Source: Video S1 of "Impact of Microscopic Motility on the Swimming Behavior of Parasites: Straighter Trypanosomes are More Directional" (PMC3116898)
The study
The authors film single Trypanosoma brucei brucei, a flagellated blood parasite, track them, and ask how swimming behaviour differs between cells of one culture and how it relates to cell shape and body movements.

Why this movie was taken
It is an example from the low-magnification tracking recordings. The cells are wild-type, monomorphic bloodstream forms (strain Lister 427, MITat 1.2) in HMI-9 medium between a slide and a coverslip, a nearly two-dimensional space without chemical gradients, at room temperature, dilute enough that tracked cells do not touch others. Transmitted light, 20x objective, no fluorescent marker; slightly out of focus on purpose to raise contrast, with the background subtracted by software. Single panel with black bars above and below. The white line is the computed track of the cell's centre of mass and is already drawn in full in the first frame. Recorded at 7 frames per second, displayed at 10 Hz; many frames in the file are repeats. No clock or scale bar is visible in the frames supplied.

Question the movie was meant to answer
How does this individual cell move over the recording, in path, orientation and any pauses or turns?

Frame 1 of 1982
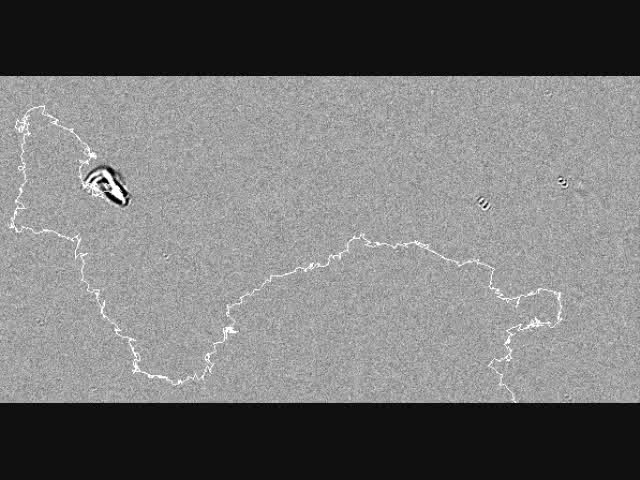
The system is a single bloodstream-form trypanosome, which swims with one flagellum attached along most of its elongated body. From other work, the flagellum emerges near the posterior end and runs to the anterior tip, where its free end extends beyond the body. Dynein-driven bending waves usually travel from this tip toward the base and pull the cell flagellum-first, while waves running the other way can back it up or reorient it. A corset of microtubules beneath the membrane makes the body elastic, so each beat also bends the cell. At this scale viscosity dominates and coasting is negligible, so progress depends on continued beating.

With no gradient or touching neighbour, the recording tests how this cell's own motor and body shape set its path, turns and pauses. The cell is now strongly bent, with an arched part joined to a straighter arm, probably a snapshot of beating or turning. Defocus hides the flagellum, so I cannot yet assign anterior and posterior. The cell sits at a small tangle at one end of its precomputed track, probably the start. Beyond it the track shows long, directed stretches with fine jitter, broken by sharp turns and compact knots, suggesting net travel interrupted by reorientation or stalling. Motion itself remains to be seen.

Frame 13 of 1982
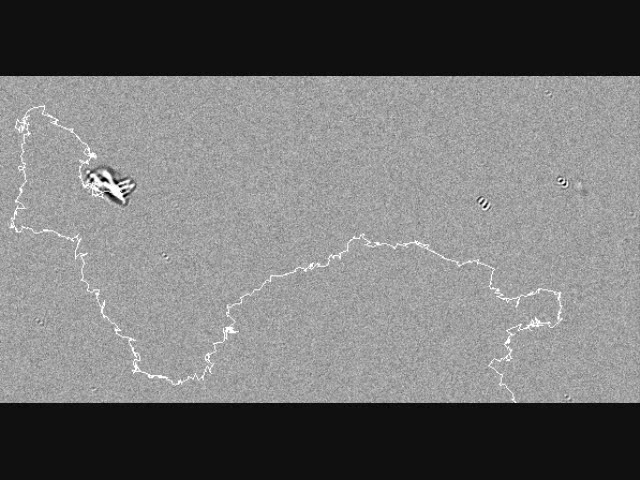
The trypanosome is actively bending but making almost no headway, so its motor is running without producing net travel. A copy of its opening posture stays printed beneath it, so only what departs from that arch and straight arm is informative. The cell itself opens its hook into a shallower bend on the starting tangle, and its end away from the tangle turns out sideways as a short projection. The tangle therefore probably records a stall with continued shape change rather than an inactive cell.

The projection could be a thin, flexible anterior end swinging out, or an end of the body tilting or rolling out of focus; defocus fringes split it into prongs, so I would not count them as separate structures. Underneath, dynein-driven bends are probably deforming the microtubule-stiffened body without a sustained tip-to-base wave train to pull it forward. Bloodstream-form flagella beat at about 18 Hz when swimming forward (PMC3499580), too fast for 7 frames per second to resolve, so wave direction, and hence polarity, remains unassigned.

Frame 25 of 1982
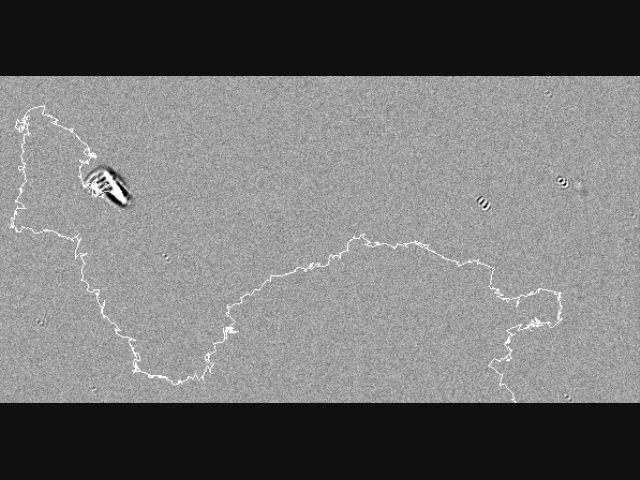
The trypanosome remains stalled on its starting tangle, but its motor is still reshaping it: the side projection is gone early in the interval, the whole body arches, and the cell then settles into a compact hook. During the arch the thicker half, on the side away from the tangle, curves and then straightens again, while a paler, thinner end sweeps over the tangle and folds in toward the body.

The projection's quick disappearance shows it was a passing posture. The end that carried it now looks thick, so tilting or rolling of the body explains it better than a swinging flagellum. The paler tangle-facing end is the better candidate for the flexible anterior, but polarity is still unproven. Probably flagellar bends are being resisted by the elastic microtubule corset, and in this folded shape their thrust is poorly aligned, so strokes change the cell's shape without yielding net travel. A lasting reorientation is not yet visible.

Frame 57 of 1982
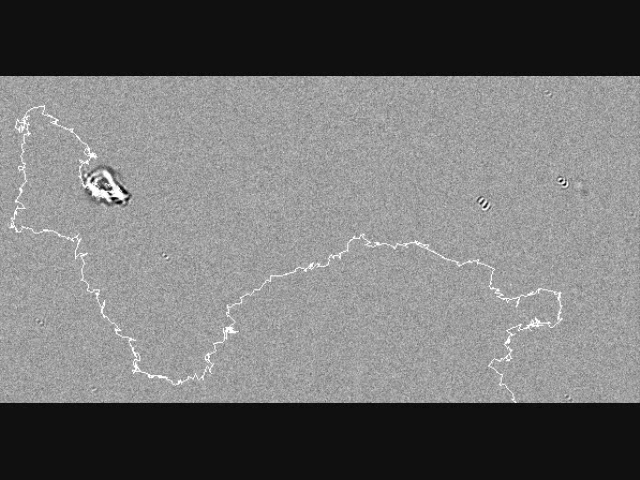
The trypanosome is still stalled, now reversing its bends instead of swimming away. From its compact hook it first arches with both ends pointing the same way, then passes through a zigzag into a cup bent in the opposite direction. It draws out nearly straight for a moment and finally bends into a shallow L, with its paler, thinner end raised toward the exit of the tangle. Its centre shifts by only about a sixth of a body length.

Both ends move, so nothing marks one part as anchored or passive. The paler end changes shape most and may be the flexible anterior, although overlap and rolling could mimic this, and at this frame rate I cannot tell one stroke from several.

Dynein-driven bends of alternating sign, helped by elastic recoil of the microtubule corset, probably produce these reversals; a half-roll of a curved cell would look similar. With thrust pointing in changing directions, much of it would cancel. Adhesion at one fixed point would not let both ends travel freely, so it is not needed here.

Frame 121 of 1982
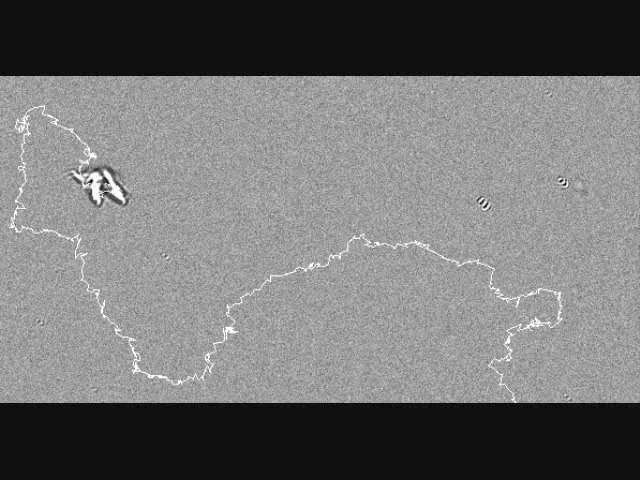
The trypanosome is still stalled, but its body keeps switching between cups, hooks and nearly straight postures and creeps about a third of a body length toward the exit of the tangle. It is cupped at first, draws out straight, passes through a zigzag and a compact fold, cups again, straightens once more and ends as an arch lying beside the copy of its opening posture.

A slender process appears repeatedly at the exit-facing end, sometimes reaching outward and sometimes curled, while the opposite end stays thick. That strengthens the case that the exit-facing end is the flexible anterior with its flagellum, though defocus still blurs the outline and polarity is not proven. Several alternating bends fit flagellar bending along the attached body, probably helped by elastic recoil of the microtubule corset, but wave direction is unresolved.

The whole cell shifts and no point stays fixed, so firm adhesion to the glass is unlikely. Poorly coordinated or reversing waves could explain the slow net movement. No departure is visible yet.

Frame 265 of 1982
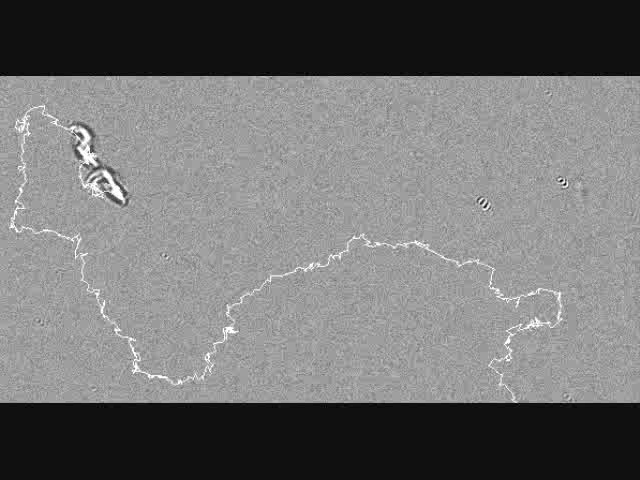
The trypanosome has left its starting tangle, but its advance is brief and soon slows into reshaping at the next small knot of the track. Its slender end first curls outward, then the whole cell pulls clear, moving a little under one body length in net distance. It then passes through sharply folded, zigzag and hooked postures before stretching into a shallow S, with its slender end pointing along the coming path.

The arch and straight arm left behind are not part of this cell: they match its opening posture and never change, so they are a copy of the first image left by processing rather than a second organism.

Opening the folds probably lets successive dynein-driven bends push in similar directions, giving net thrust. The thin leading end fits flagellum-first swimming, but wave direction remains unresolved.

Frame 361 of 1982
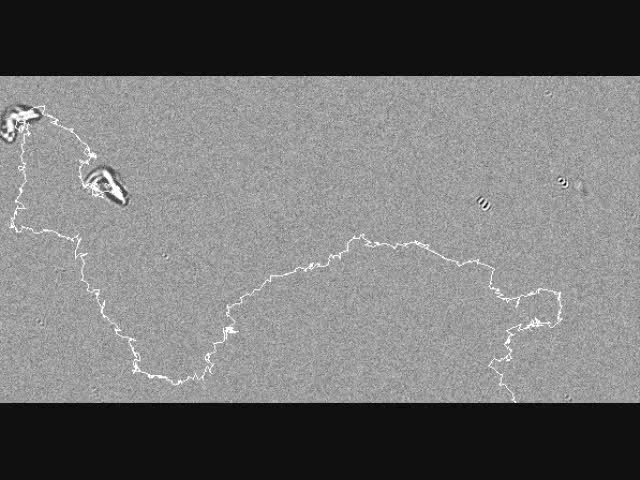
The trypanosome now makes its first sustained run, covering roughly one and a half body lengths, and then bends into a sharp turn. A faint, slender end leads and flicks from side to side while the thicker part trails, the best evidence so far for flagellum-first swimming, although wave direction remains unresolved. The body alternates between nearly straight, arched and L-shaped postures without an evident loss of pace, so headway does not depend on holding a straight shape; probably successive tip-to-base bends to either side now add up along one axis.

The turn starts at the front: the thin end juts out sideways, then the body arches, and finally the leading half folds back beside the next knot of the track while the trailing half still lies along the approach. A large bend of the flexible anterior is probably redirecting thrust and steering the stiffer rear, without needing an external cue; rolling could contribute. The compact hook resembles the earlier stalled postures, but whether the cell stalls here is not yet visible.

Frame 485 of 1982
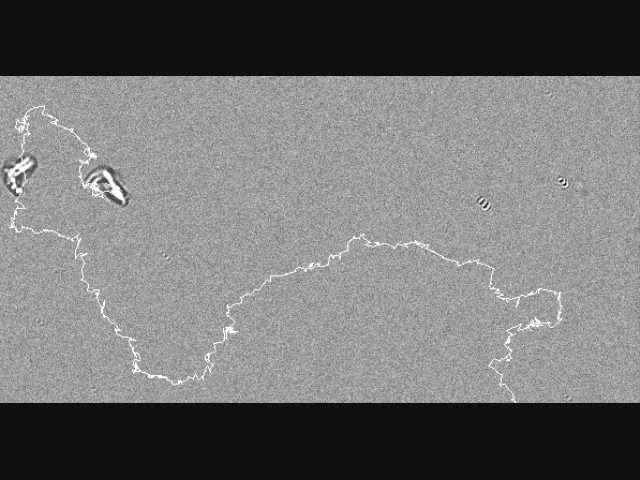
The trypanosome completes its sharp turn through a brief stall, then departs along the next stretch of the track, well over a right angle from its approach. Around the knot it creeps only slightly while its posture cycles: its slender end points mostly to the outer side of the turn, partly cut off by the border of the field, while the body bunches up, hooks and zigzags. Progress quickens as the zigzag opens into an extended posture along the new stretch, and peaks as the cell then forms a V with its thinner arm ahead. By the last frame it is roughly one body length beyond the knot and folded again.

The slender end probably sweeps through several headings before flagellar pulling lines up with an exit, and the stiffer rear follows. That supports flagellum-first steering, though wave direction remains unresolved. As on its first run, the cell advances even while sharply bent, so where the leading end points, and how consistently its waves run, may matter more than straightness. Rolling could also contribute to the changing outline.

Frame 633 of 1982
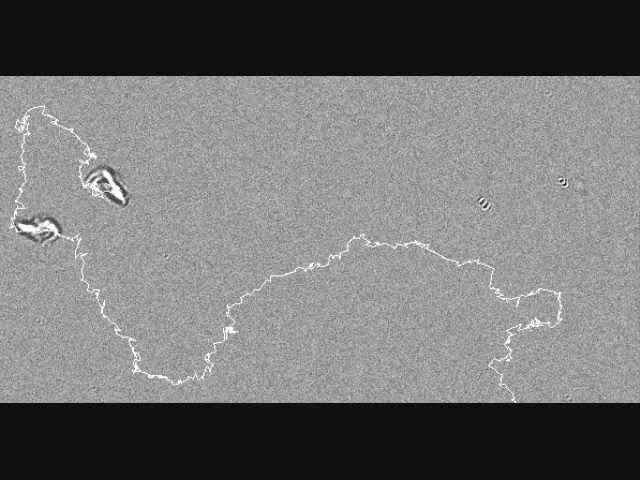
The trypanosome runs on by about one body length and then makes a second turn, close to a right angle, slowing about as much as at the previous knot but for a shorter time. On the straight stretch it advances through a V with its thinner arm pointing ahead and then a compact zigzag, confirming that it can progress while strongly bent. At the corner the thin end swings into the coming direction first, making an L while the thicker part still lies along the approach, and the cell lingers in this posture. It then curls into a tight U and reopens with its whole body along the new stretch, its leading end hooked.

This order again supports steering by the flexible anterior: flagellar bends probably redirect its pull, then draw the stiffer rear around. Elastic recoil of the microtubule corset may help open the U. The track has only a small corner here because the body wanders little during the pause, so a compact corner does not mean that the cell kept its pace. Wave direction remains unresolved, and rolling could contribute to the outlines.

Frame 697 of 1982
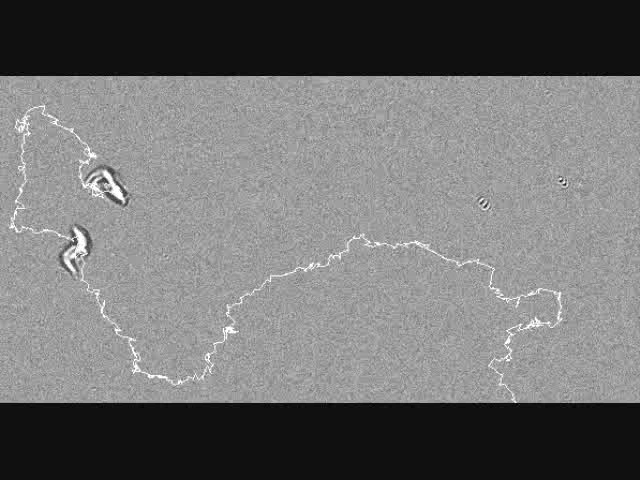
The trypanosome advances by roughly one body length along the short stretch, then slows to about half its pace to make a third sharp turn, this time bending to the opposite side from the previous two. Its leading half curls up, reopens and swings toward the new stretch while the thicker rear still lies along the approach. The thin end then overshoots, folding into a V that points partly backward. The cell keeps moving, more slowly, while the V tightens, then opens into a zigzag with its rear swung around and its thin arm pointing roughly along the coming path.

The order again fits steering by the flexible anterior, but the overshoot weakens my earlier emphasis on where the tip points: one posture does not set the heading. Probably the net pull of many bends, plus elastic recoil, rotates the cell, and successive tip-to-base waves then draw it forward. The opposite turn argues against a strictly one-handed path; rolling of an asymmetric cell could switch its turning side. Wave direction remains unresolved.

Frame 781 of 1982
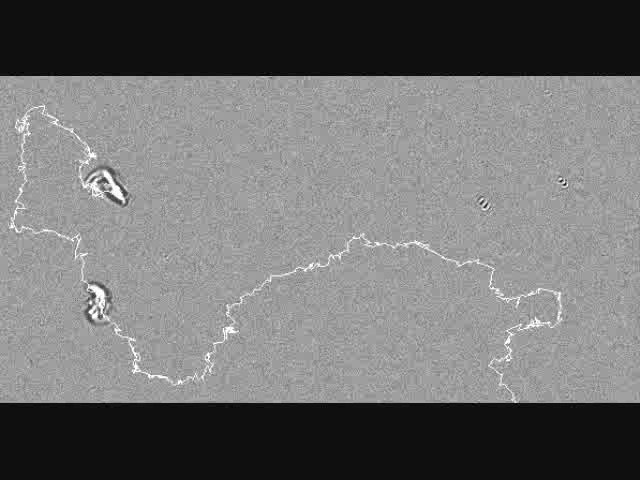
The trypanosome turns its third reorientation into a run, advancing a little over one body length with only a gentle change of heading. It starts slowly while still folded, its thin arm reaching toward the new stretch, drawing back into the zigzag, then extending ahead in an L. The fastest progress comes as the body unfolds nearly straight along the path. The thin leading end then swings out to one side, and by the last frame the cell has slowed and bunched up.

Straightening may therefore matter more than I allowed after the second turn: folded cells can advance, but here the aligned body goes fastest, probably because successive tip-to-base bends pull along one axis. A few snapshots cannot separate cause from consequence, since a steady wave train could itself keep the body extended.

The sideways swing has not yet turned the path, again suggesting that a lasting bias over many beats, not one tip excursion, sets heading. Wave direction remains unresolved.

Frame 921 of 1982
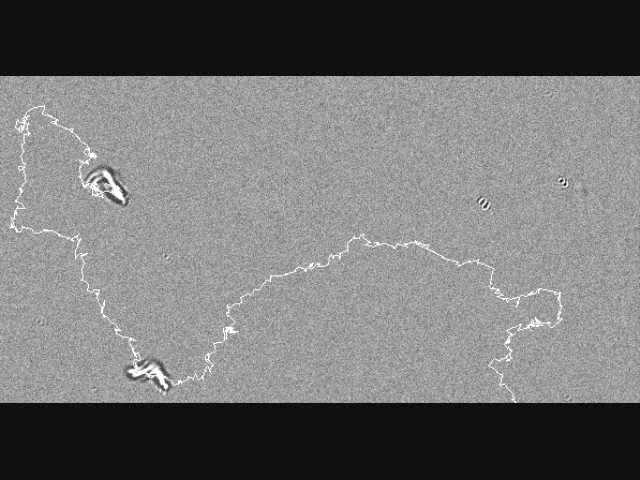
The trypanosome continues its run for a little over one body length, then slows and makes a fourth turn without a prolonged stall. The bunched posture was brief: the cell unfolds into a gentle bend and travels fastest with its slender end ahead and its thicker rear roughly along the path. That end appears first on the inner side of the coming turn, then hooked to the opposite side, then back again, while the cell keeps its heading. As progress slows, the body forms an L and curls at the corner, then leaves in a zigzag with its rear swung around.

These side-to-side excursions support my view that one tip position does not set heading. Probably an imbalance between flagellar bends to the two sides, lasting several beats, redirects the pull, and the elastic body transmits that rotation to the rear. The cell turns toward the same side as in its first two turns, so a turning bias remains possible, though not a strict one. Wave direction remains unresolved.

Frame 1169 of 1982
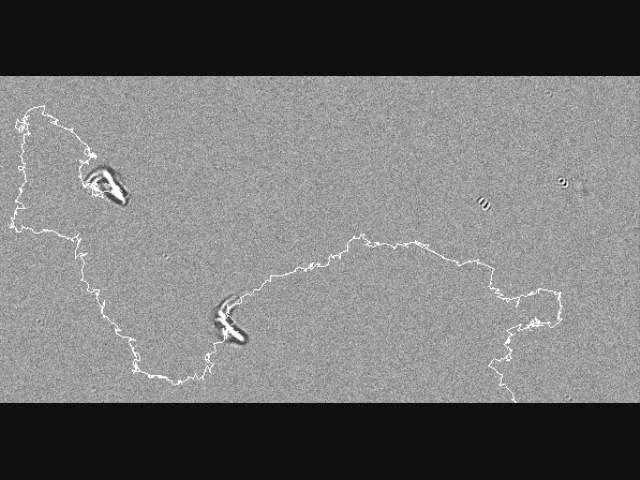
The trypanosome rounds a fifth turn while still running, covers a little over two body lengths, then slows at the compact knot beyond. Its thin end reaches into the coming direction while the thicker rear still lies along the approach. The rear then swings around, and the cell advances through the corner faster than just before it, so reorientation need not brake the cell as in the earlier turns. The turn is to the same side as all but the third, strengthening the case for a turning bias, perhaps from asymmetric flagellar attachment, though five turns are few.

The cell briefly elongates, slows in a hook, then surges to the knot. There its C-shaped body reverses curvature with little advance, and the thin end changes sides to point along the next stretch. A bend of opposite sign or a half-roll of a curved cell could explain this. Beating probably continues while thrust is poorly aligned; wave direction remains unresolved.

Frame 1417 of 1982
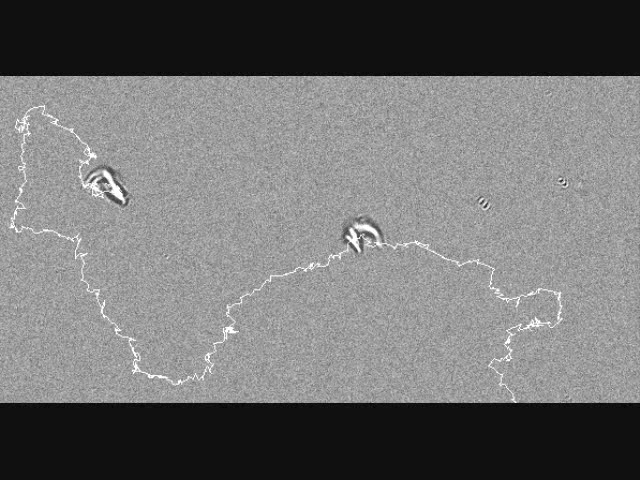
The trypanosome breaks out of its pause at the knot and makes a sustained run of roughly three body lengths, veering first and then starting another bend of its path. It barely advances at first, and its thin end swings back away from the coming direction, so its aim at the end of the last interval did not set an exit. The cell then forms an L with the thin end ahead, and the rear swings in line. Progress is fastest through this realignment, then settles to a steadier pace even as the front juts sideways and hooks. Probably tip-to-base waves have become persistent enough for side-to-side excursions to average out.

Near the crest of the track the thin end leads into the new stretch, then the body arches over without a clear stall. Both changes of heading are toward the side of the third turn, so I now give the proposed turning bias less weight. Rolling of an asymmetric cell could alternate the side. Wave direction remains unresolved.

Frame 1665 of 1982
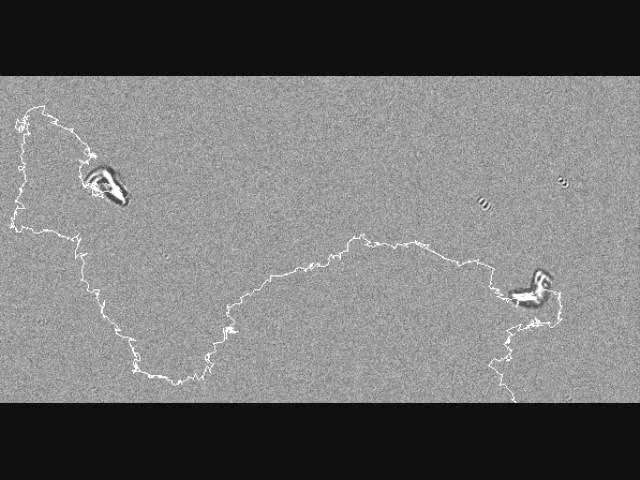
The trypanosome completes its bend over the crest and makes another sustained run, covering roughly three to four body lengths, then sidesteps and slows without a prolonged stall. It speeds up after the crest and travels fastest while still bent, first as a zigzag and then with its rear along the path and its thin end jutting sideways or hooked. This again suggests that a persistent tip-to-base wave train, more than a straight posture, sustains headway.

The sidestep joins two opposite turns within about one body length: the cell first veers to the side of the third turn, then back. Midway, the body forms an L, its thin end already pointing into the second stretch while the rear lies along the short one. The front's pull is probably redirected before the elastic, microtubule-stiffened rear has finished swinging around. Such quick alternation further weakens any fixed turning bias; rolling or a switch in beat asymmetry could explain it.

Afterwards the front swings off the path and curls into a hook while the cell moves slowly; late in the interval its front reaches ahead and the cell speeds up again, before the front hooks once more. Wave direction remains unresolved.

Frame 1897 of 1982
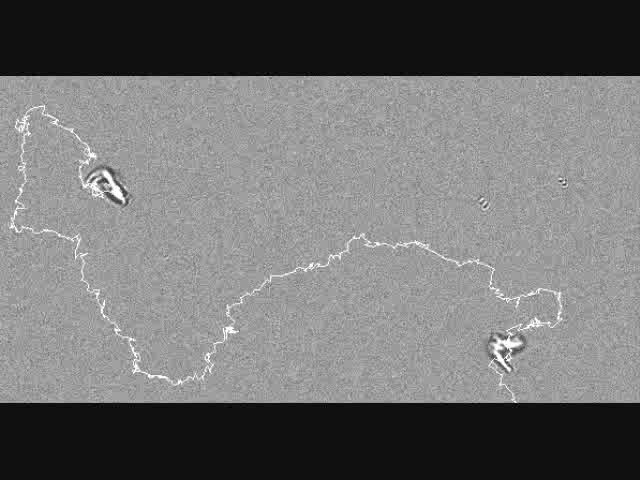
The trypanosome reverses its heading through two turns to the same side as the third, slows almost to a stop, then veers back the other way, covering a little over two body lengths. The hooked front had pointed away from the first turn, again showing that one tip posture does not set heading. The cell moves fastest as it arches into that turn, front first, and has already slowed when the body draws out nearly straight along the short stretch, so a straight posture alone does not give speed. At the next corner the thin arm folds into a V, overshooting the exit while the thicker rear still lies along the approach. The body opens into an arch along the new stretch but pauses while its front hooks again.

Probably repeated beats with a one-sided bias, helped by elastic recoil, swing the rear around, while poorly aligned thrust stalls the cell afterwards. It escapes through a zigzag whose front leads into the opposite turn, with a brief return of speed, and ends compact and slow with its slender end near the onward path. Reversing the net direction thus needs no backward swimming: the same end appears to lead throughout. Wave direction remains unresolved.

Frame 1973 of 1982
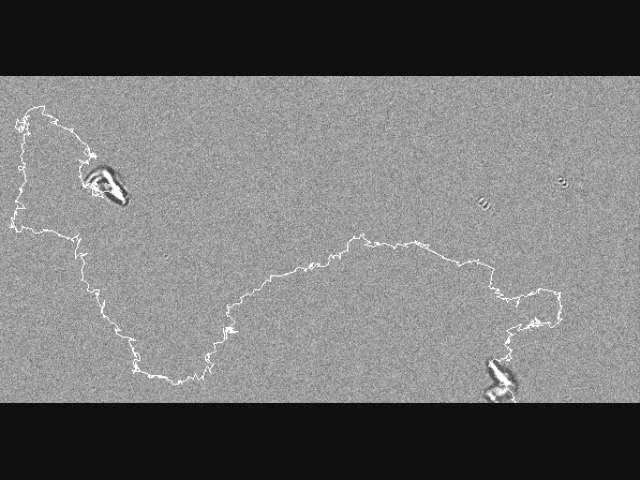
The trypanosome keeps swimming as it nears the border of the field, but advances only about two-thirds of a body length, because much of its beating goes into reshaping. From its compact posture it opens into an L and then a C, its thin end swung sideways, while it barely moves. It next arches into a V with one arm along the onward path and sidesteps, bunches up, then draws out with its thicker rear over the corner it has just passed. By the last frame its front has curled sideways again.

The bend reverses and then returns, as alternating flagellar bends, or rolling of a curved cell, would produce. Probably tip-to-base waves continue, but their thrust is only intermittently aligned. The remaining track ends at the border, so the cell probably leaves view rather than stops.

Overall, this cell alternates directed runs with stalls and turns to either side, with no external cue evident. The slender end usually leads, though polarity is ambiguous in the folded postures and wave direction was never resolved.

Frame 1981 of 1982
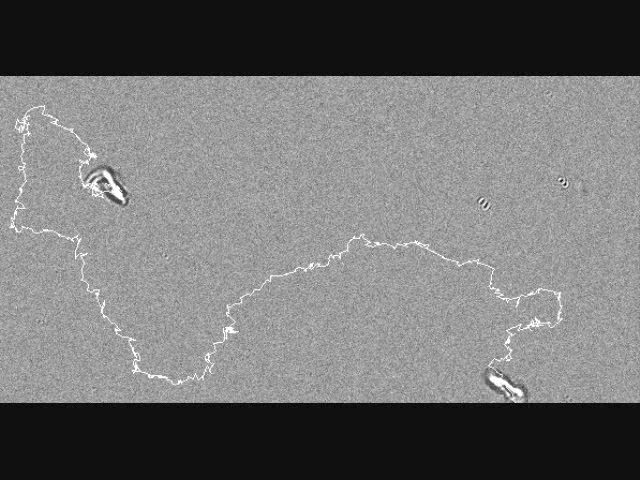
The trypanosome spends its last moments in view re-aligning its body with the onward path, with little net advance. Its curled front swings across from one side, so the body opens into an arch with the front pointing along the remaining track while the rear stays near the corner. The bend then flattens into a compact, nearly straight posture along that stretch, and the rear draws slightly away from the corner. The front is cut off at the border, so I cannot tell whether it is extended or partly folded back beside the body.

Alternating flagellar bends, helped by elastic recoil of the microtubule corset, probably unfold the cell; a roll could contribute. As at earlier turns, the front is redirected before the rear falls into line, which supports flagellum-first steering, although wave direction remains unresolved.

The recording ends with the cell at the border, so the departure I expected is not shown. Its continued reshaping indicates that its motor is still active.

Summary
The trypanosome probably swims by dynein-driven bends of one attached flagellum, which also deform its elastic, microtubule-stiffened body; beating itself was not resolved. I give frame numbers because repeated frames make elapsed time uncertain.

Through frame 121 the cell kept reversing its bends while creeping only about a third of a body length on its starting tangle. By 265 it had made a brief advance and slowed again. Its first sustained run, ending in a sharp bend, came by 361. A short stall and departure on a new heading followed by 485, a second turn with a shorter pause by 633, then turns around 697 and 921 with a run between them. It rounded another turn without stopping and paused at a knot by 1169, then ran farther from 1169 to 1665. It reversed its heading through successive turns by 1897, almost stopping near 1810, and was still reshaping at the border at 1981. The slender end usually led and the thicker rear followed. The unchanging shape left at the start matches the opening posture and is a copy of it, not another cell.

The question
The movie answers this partly, and clearly for the path. The cell alternates directed runs with slow reshaping and turns to both sides, ending roughly eight to nine body lengths from its start after a winding route of about twenty. Frames 1–121 show the initial stall, 265–485 a run, sharp turn and pause, 697 a turn at about half pace, 1169–1417 escape from a knot into a sustained run, and 1665–1897 heading reversal by turning. By contrast, the tumbling walker in the companion recording ends less than half a body length from its start.

Orientation is only partly answered: the slender end usually points or swings forward first, but folded postures obscure polarity, as does the superimposed copy early on. In the companion high-speed recording of a persistent walker, bends appear first at the faint slender end and pass toward the thicker end, which supports reading that end as the flagellar tip here. In this movie wave direction, rolling, speed in physical units and exact pause durations are unresolved. One cell cannot show how the culture varies.

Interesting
1. The cell stalled while still bending, then left and ran. It may have switched from irregular or reversing beats to persistent tip-to-base waves; in unobstructed medium, alternating beat directions are known to interrupt travel and rotate the cell (PMC3499580). Adhesion at one fixed point is less likely, because both ends and the centre moved. The stall is certain, its mechanism is not. High-speed imaging with a flagellar marker, on passivated and untreated glass, would separate them.

2. The slender front usually swings first, sometimes overshooting, and the cell reverses heading without evident backward swimming. Sustained one-sided beating, passed on by the elastic body, could steer it; brief beat reversals are an alternative. Straight posture is only weakly linked to speed. I am moderately confident in the sequence and less in the cause. Marking the flagellar tip and posterior, then measuring bend asymmetry and rear rotation, would test this.

3. Most early turns go to one side, while the crest and later reversal go to the other. Persistent swimmers elsewhere roll about three times per second (PMC3499580), so a bend fixed in the body need not keep one turning side; chance is also possible. My confidence is low. Three-dimensional tracking of many cells at different chamber depths would show whether rolls precede switches.

